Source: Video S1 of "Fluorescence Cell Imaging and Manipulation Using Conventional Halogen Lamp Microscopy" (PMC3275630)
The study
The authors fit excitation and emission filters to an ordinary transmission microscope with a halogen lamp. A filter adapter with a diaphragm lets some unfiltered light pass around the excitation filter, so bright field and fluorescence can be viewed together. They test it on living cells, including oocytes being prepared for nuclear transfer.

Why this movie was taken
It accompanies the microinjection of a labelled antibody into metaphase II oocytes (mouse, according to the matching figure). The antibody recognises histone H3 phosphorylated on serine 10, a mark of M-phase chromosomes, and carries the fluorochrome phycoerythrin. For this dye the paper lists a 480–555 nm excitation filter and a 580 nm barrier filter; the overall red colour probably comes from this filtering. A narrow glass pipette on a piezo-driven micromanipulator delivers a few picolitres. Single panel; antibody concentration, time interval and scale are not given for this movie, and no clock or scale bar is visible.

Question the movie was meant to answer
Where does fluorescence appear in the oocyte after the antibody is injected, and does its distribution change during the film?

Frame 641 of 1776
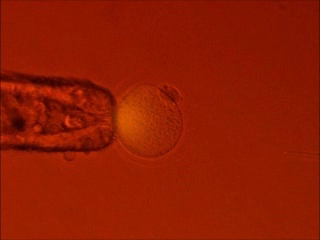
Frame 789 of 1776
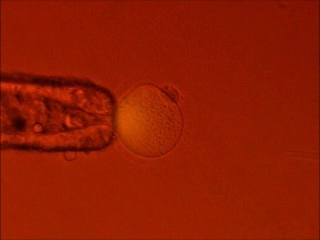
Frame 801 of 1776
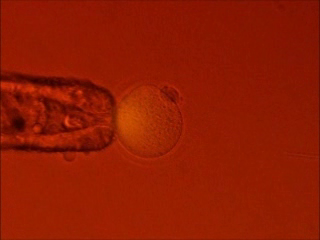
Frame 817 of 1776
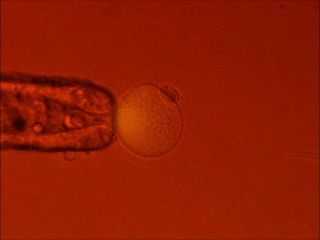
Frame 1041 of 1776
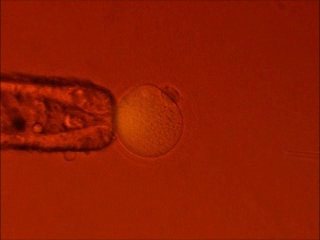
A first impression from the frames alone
A local antibody sink builds up slowly against the smoothing of diffusion and shows no clear saturation. Seen: a slight local excess (frames 641-789) becomes a faint patch by 1041. It strengthens in the same place through 1257, 1509 and 1733, while neighbouring cytoplasm nearly levels off and the release-site pool fades. Established: free diffusion removes local peaks and cannot build them, and metaphase II chromosomes carry histone H3 phosphorylated on serine 10 with no nuclear envelope around them. Inference: chromosomes are capturing the conjugate. Growth that continues after the neighbouring supply has levelled suggests that slow access to the epitope, or slow binding by a bulky conjugate in compact chromatin, limits the signal rather than arrival alone. The film may therefore record capture kinetics inside a living egg, beyond the simple location the authors wanted.

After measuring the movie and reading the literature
Injected antibody gradually lights up egg chromosomes
In the one filmed mouse egg, an injected fluorescent antibody spreads out while one spot under the surface keeps brightening, which the authors already explain as the antibody binding chromosomes and plot up to a plateau at about 7 to 8 minutes.

Several needed tests cannot be run here: this egg has no DNA dye, no non-specific conjugate, no bleaching experiment and no clock. Cause therefore rests partly on the paper, and mechanism stays untested.

A metaphase II egg has no nuclear envelope, so an injected antibody can reach the chromosomes directly. The first reader saw a patch beneath the cortex grow after injection and proposed chromosomes capturing the antibody, slowly because the label is bulky.

The growth is real in the one injected egg filmed. After frame 950 the patch rises faster than all 170 other positions tested inside the egg (1.24 against at most 0.26 grey levels per 100 frames). Its surroundings are then level, whole-egg fluorescence is nearly constant, and the patch goes from two thirds of its ring to 1.8 times it. The early part of the claim is weaker: at frames 641-789 the absolute excess is not unusual, and it stands above every other position only from about frame 948, or 684 after subtracting each position's early baseline.

Passive filling does not fit. Chromosome capture does, and the authors say so. Their text cites this video for the dispersal and then describes chromosomes appearing within minutes. Figure 3 shows the stages, resolves single chromosomes and plots brightness against cytoplasm, flattening at about 7-8 minutes. Figure 4 shows labelled chromosomes being removed from mouse eggs.

'No clear saturation' describes a short film. With linear grey levels a saturating or reversible model fits better than irreversible capture, but with a display gamma of 2.2 that preference disappears. The film cannot decide; the paper's longer plot does.

The reader's argument about slow access is incomplete, since a perfect sink in level surroundings also fills linearly. Comparing capture with the most that diffusion could deliver, scaled by the egg's own relaxation time so that frame rate cancels, gives about 2-20% across plausible geometry and gamma. This leans towards slow access or binding, but a conjugate of which only a small part can bind would look the same. It is one egg, in compressed video.

The nearest paper opened is the source itself. Related work reports whole IgG reaching mitotic chromatin and dye-dependent Fab enrichment on mitotic chromosomes; neither passage gives this capture rate. Video S2 starts with labelled eggs and cannot test the kinetics.

Verdict: real, correctly attributed, and already plotted by the authors. What remains is a rough, single-egg hint about the rate limit. A graded-size probe series with a non-specific conjugate would test it.

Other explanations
1) Passive filling, with or without delay: predicts a fixed ratio; observed ratio rises 0.67 to 1.81 and the fit is poor. About 1%.
2) Drift, focus or compression artefact: shifts about 0.7 px or less, brief focus events, 0 of 170 other positions rise as fast after frame 950. About 1%.
3) Non-specific sticking to spindle or chromosomes: no control in this film. Alexa 488 and 555 conjugates to the same mark give cortical spots in Fig. S3A-F, so phycoerythrin alone is not required. About 3%.
Among capture mechanisms (what limits the rate):
4) Delivery by diffusion: a perfect sink in level surroundings also fills linearly, so the ring plateau does not exclude it; the 2-20% estimate speaks against it. About 15%.
5) Only a small part of the conjugate can bind, so supply is overestimated: not excluded. About 30%.
6) Slow access or slow binding: about 45%; remainder undecided.
Site saturation and unbinding fit equally well (AICc within 0.2) and neither is required under gamma 2.2.

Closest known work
PMC3275630 (source; opened): nearest. Same antibody, cell and rise, over a longer time and with a plateau. Left as new: only the patch-against-local-supply comparison and a rough rate-limit estimate from one oocyte.
PMC4522274 (passages opened): whole IgG reaches chromatin in mitosis, with high affinity and bivalency; Fab binding lasts <1 to about 30 s. No capture rate for IgG-phycoerythrin in eggs.
PMC4153647 (passages opened): labelled H3S28ph Fab concentrates on mitotic chromosomes in living HeLa cells, depending on dye. Different epitope, probe and cell; no capture rate in the passages read.
Searches in checks showed nothing nearer; the paper tried in a check was not available.

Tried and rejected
Rejected: passive filling and delayed filling; drift, focus, bleaching, exposure.
Went against my reading: (a) the film's sign of saturation vanishes with gamma 2.2; (b) a straight line nearly equals the saturation fit at 3-px radius (AICc -97.4 against -100.4) and beats irreversible capture at all radii with linear grey levels; (c) frame 443 onset and the absolute excess at 641-789 are not distinctive; (d) 1 of 170 positions rises faster over frames 640-790; (e) the sink-rate ratio is wider than I first gave, 0.02-0.20 rather than 0.08-0.15; (f) early excess is negative, about -1.5, unexplained but similar to some controls.
My first reversible fit was stuck at zero off-rate and was redone. Capture kinetics not testable in Video S2. Green in the oocyte peaks at 161, not clipped; red at 255 in 0.003% of oocyte pixels.

